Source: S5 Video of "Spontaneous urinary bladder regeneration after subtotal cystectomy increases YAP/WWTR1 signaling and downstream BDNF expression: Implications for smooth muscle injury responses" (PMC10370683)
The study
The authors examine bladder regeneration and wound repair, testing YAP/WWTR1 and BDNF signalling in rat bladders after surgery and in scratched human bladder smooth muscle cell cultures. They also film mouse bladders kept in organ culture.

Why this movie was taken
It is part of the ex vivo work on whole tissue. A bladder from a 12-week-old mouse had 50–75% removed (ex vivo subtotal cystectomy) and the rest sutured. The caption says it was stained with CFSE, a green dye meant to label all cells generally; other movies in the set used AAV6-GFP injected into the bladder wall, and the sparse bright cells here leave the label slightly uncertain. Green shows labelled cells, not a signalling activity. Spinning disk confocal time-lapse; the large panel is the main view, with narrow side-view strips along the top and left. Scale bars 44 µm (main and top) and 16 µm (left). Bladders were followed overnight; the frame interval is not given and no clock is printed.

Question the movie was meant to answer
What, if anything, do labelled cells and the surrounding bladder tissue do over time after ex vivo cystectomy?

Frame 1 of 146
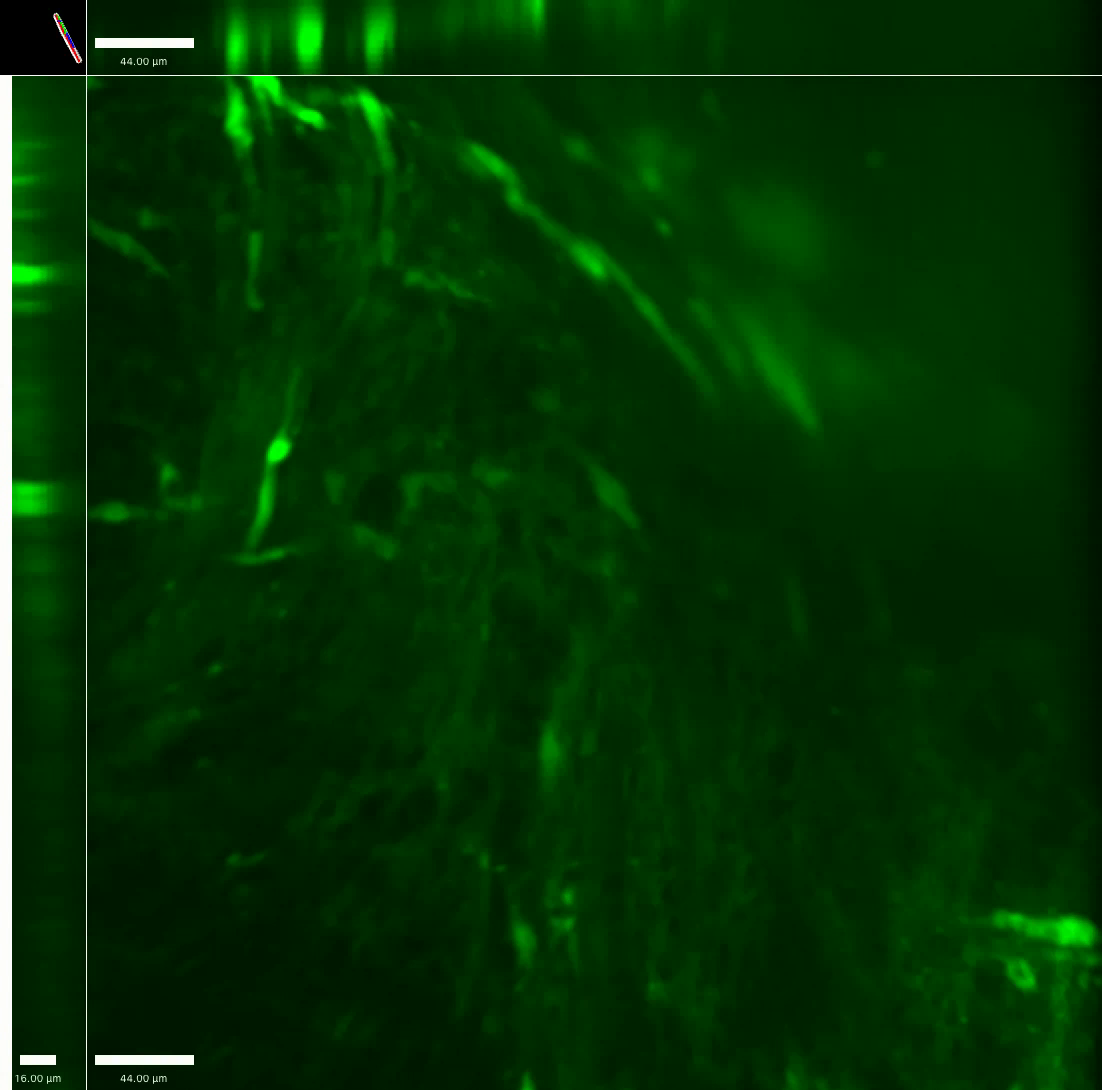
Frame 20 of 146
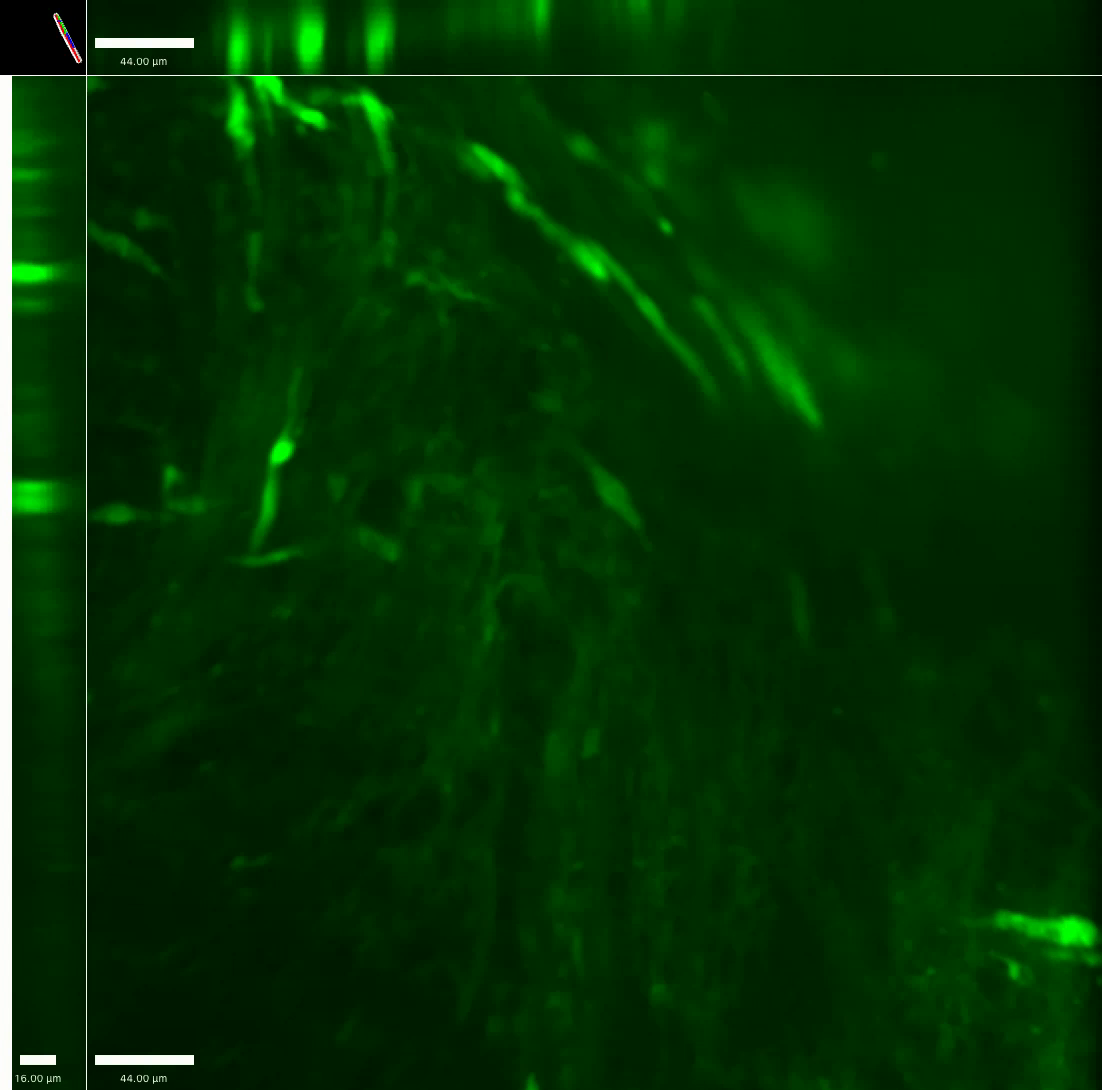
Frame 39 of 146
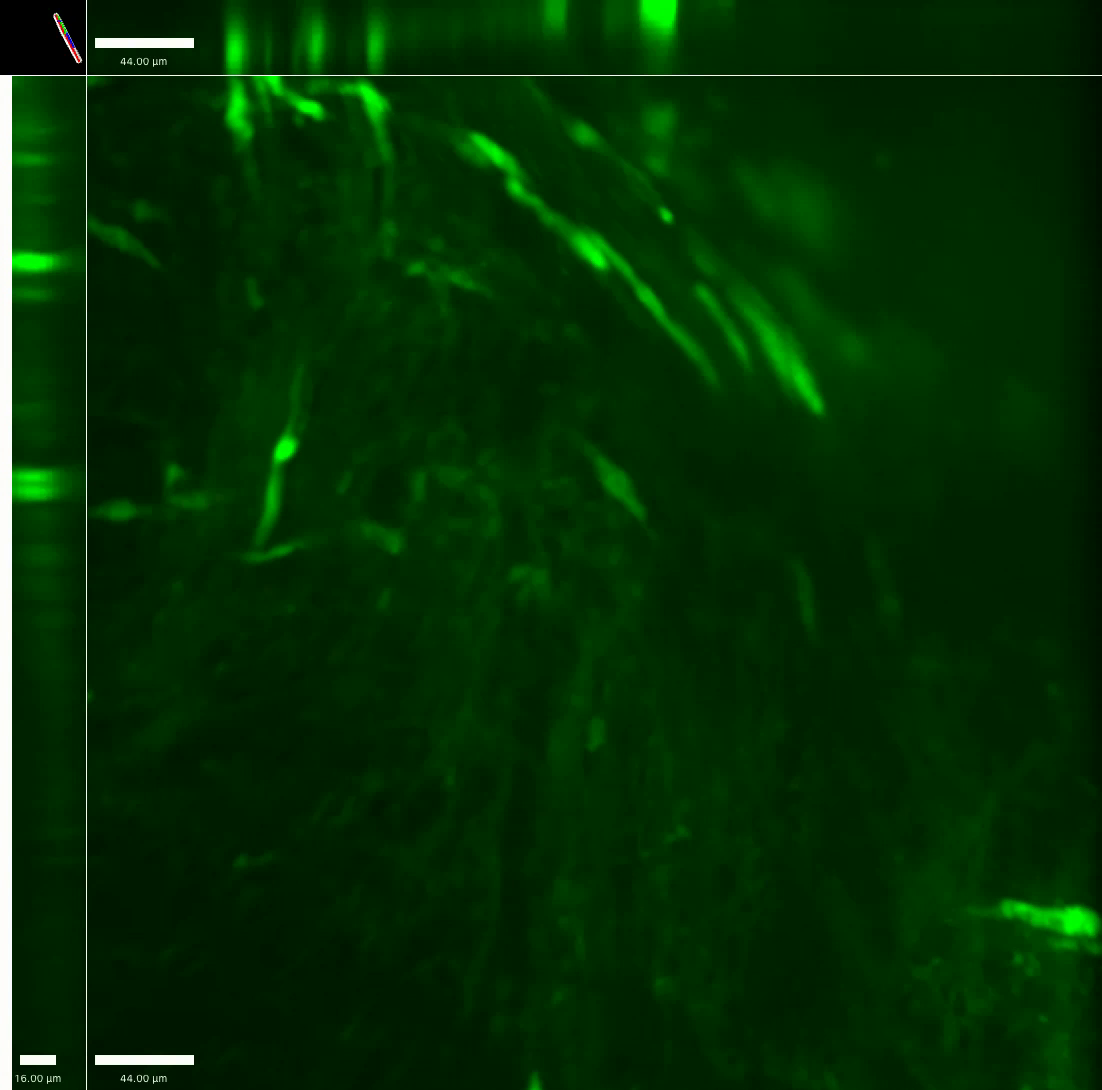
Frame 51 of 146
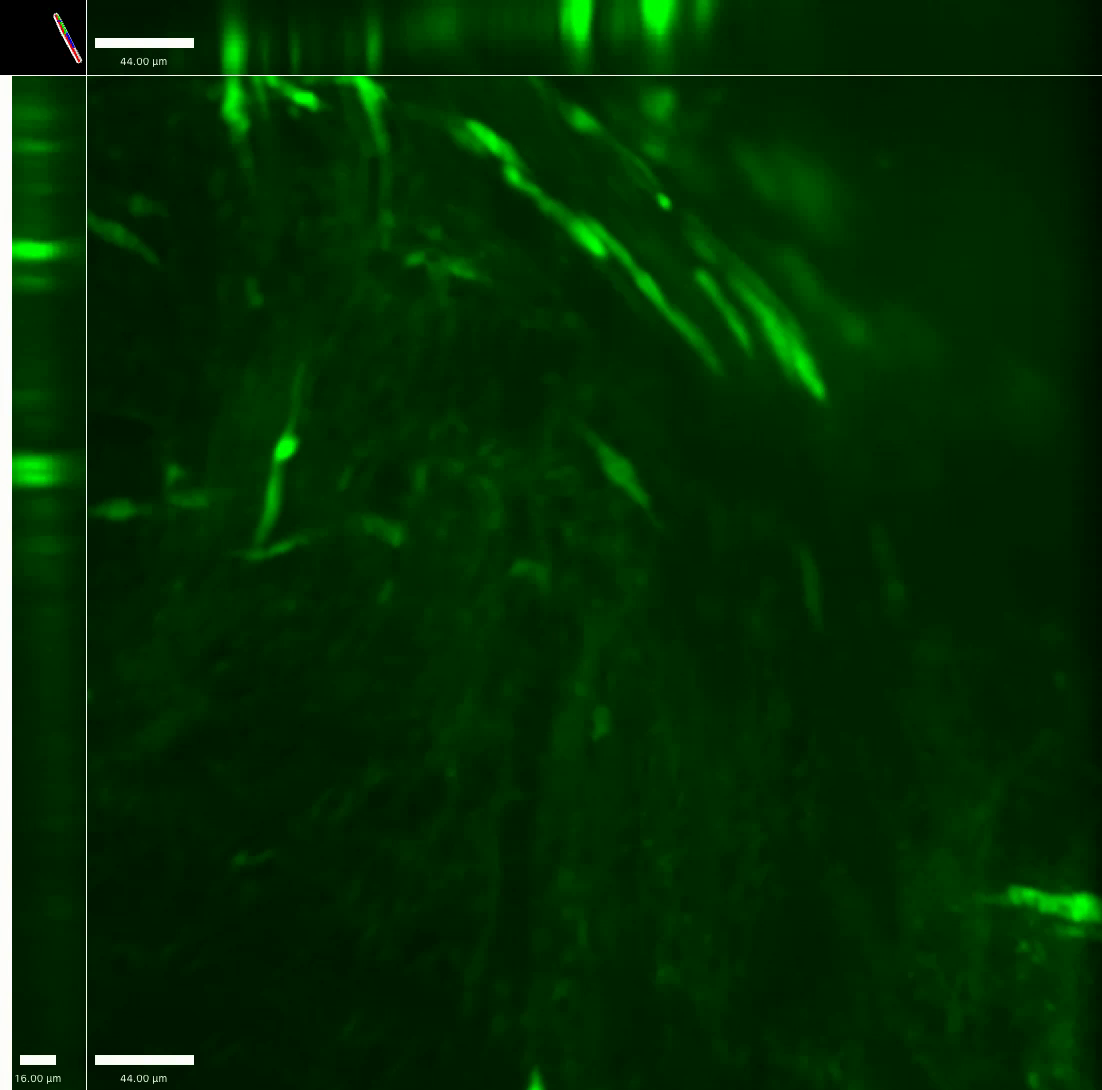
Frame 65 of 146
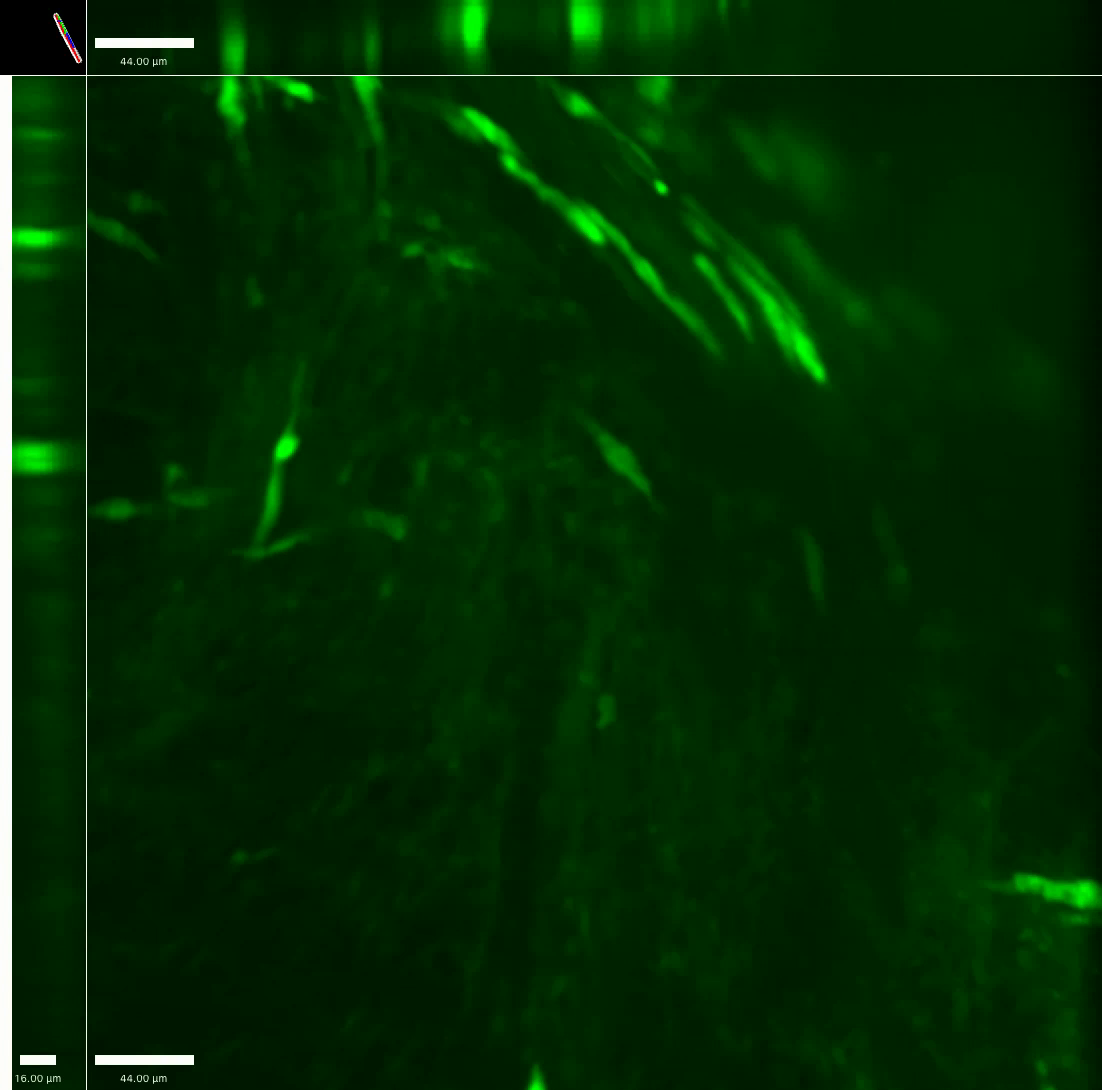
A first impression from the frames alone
Stepwise, spatially selective loss of label from individual cells. Seen: small bodies and two spindle-shaped cells in the fibrous region, and bodies beside the far marginal cell, go dark within one or a few frames by about frames 6, 15, 19 and 33, with later events at 45 and 52, some leaving faint outlines. Adjacent cells stay bright. The losses fall mostly in the first third of the movie and in two neighbourhoods, while the outer strands survive throughout. Established: CFSE-bound protein and GFP are largely cytosolic and leak when membranes rupture. Inference: a delayed wave of lytic death after surgery or ischaemia, with local vulnerability. Phototoxicity is the main alternative, although it would have to spare bright cells under the same light.

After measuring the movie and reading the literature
Single cells abruptly lose dye in cut bladder
In one movie of a cut mouse bladder kept in a dish, about 15 to 18 labelled cells or cell parts lost their green label, many of them in a single frame and mostly early on, while neighbours stayed bright; this most likely means their membranes broke and they died, but no test of death was made.

The tests that would prove death are missing: no impermeant dye, no uncut bladder, no light-dose series, no frame interval, no full stack. What follows is what the pixels show, in one movie.

Some cells in this cut, sutured and cultured mouse bladder go dark. A spindle cell in the central wall holds steady for 18 frames and then loses its signal in one step (124 to 76, background 48), soma and long process together. A branched spindle does the same at frames 13-15 (134 to 73 to 56), with its branches. Small bodies beside the marginal cell fade at frames 4-6, 9 and 33. A detector found 27 loss clusters and 5 gain clusters; I kept 20 losses on viewing, about 15-18 objects. Fourteen of 20 lose at least half their excess brightness in one frame, 19 of 20 do not return within 20 frames, and 18 of 20 fall before frame 56.

Focus loss is unlikely for the best cases. Far from those cells, successive frames correlate at 0.998 as before, and side views show labelled objects smeared through much of the stack. It is less well excluded elsewhere: correlation dips at frame 69 and slightly at 4 and 45, sharpness declines through the movie, and the side views miss the lost cells.

The first reader's map needs correcting. Losses are scattered, not limited to two neighbourhoods. The outer strands survive, but they also brighten by moving into the plane, so resistance is not shown. Background falls, which hides late losses; a wave is not shown.

The likeliest meaning is membrane failure and death of single cells. That is inference. No released-dye halo was found in the four events tested. Cause is open: surgery, lack of perfusion, handling, dye loading and light all fit an early excess, and light is not excluded by brighter survivors.

None of the three other movies opened repeats it. S4, same dye, has 21 frames; S2 and S3 are dominated by jumps, compression or focus change.

The paper describes movement and contraction; the passages searched contain no cell loss or viability test, and Figs 2 and 5 show other experiments. Loss of cytosolic content on rupture is established in cultured cells (PMC10987646) and cultured explants are known to suffer cell death (PMC6838147). Only the setting is new. The practical use is a warning: cells that vanish in this assay may be dying rather than migrating.

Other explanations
1) Phototoxic lysis (a cause nested inside the best explanation), about 25% overall. For: dye-loaded cells under repeated stacks. Against: brighter cells in the same light survive and losses become rarer rather than accumulating; cell types may differ, so not excluded. No light-dose test exists.
2) Cell leaves the focal plane, about 10%. For: tissue moves, outer strands come into the plane, regional sharpness declines, and far-field correlation dips at frame 69 and slightly at 4 and 45. Against: labelled objects span much of the stack in the side views, so defocus should be gradual; no far-field drop at frames 14 and 19; 27 losses against 5 gains. The side views do not cut the lost cells.
3) Small motile cells or debris moving off, about 10% for the small bodies (such as frames 33 at 630/490 and 118), under 3% for the two spindles.
4) Bleaching, display scaling, splicing or repeated frames, under 2%: loss is local and stepwise.
5) Dye export or reversible membrane opening without death, about 7%: no recovery seen, but no viability marker.

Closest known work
Nearest opened: PMC10987646 (passages), NINJ1 in ferroptosis. Same: cytosolic content is lost when the membrane fails, followed live. Differs: cultured cells, defined triggers, impermeant dye. PMC6838147 (passages): cultured lung slices undergo time- and oxygen-dependent cell death. Same: death in cultured explants. Differs: fixed-time bulk or stained measurements, other organ. PMC4802709 (passages): fluorescein-type dye with propidium iodide to follow cell death live in rice; same assay logic, other organism. PMC3470577 and PMC6261052 (opened by keyword): in vivo bladder after subtotal cystectomy; no match for apoptosis, TUNEL or necrosis terms. PMC9939765 not opened, search result only. What is left as new: only the setting, single-cell label loss seen live in an ex vivo cystectomised bladder, in one movie.

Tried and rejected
Focus jump: far-field correlation flat at frames 14 and 19, but low at 69 and slightly at 4 and 45; near-cell annulus correlation dropped at 14 and 19, where the ring held lost processes, while a third cell lost at frame 19 showed no drop. Dye halo: none in four events. Global bleaching or splice: no step. Gains as negative control: 5 against 27 losses, but the detector also flags moving strands and a shape-changing cell at frame 104, removed by eye. Survival traces for the mid spindle and strand were poorly centred and are not used; survival rests on regional percentiles. In S2 the same detector gives 32 losses and 21 gains, so its counts mean little without viewing. Two scripts failed and were rerun.

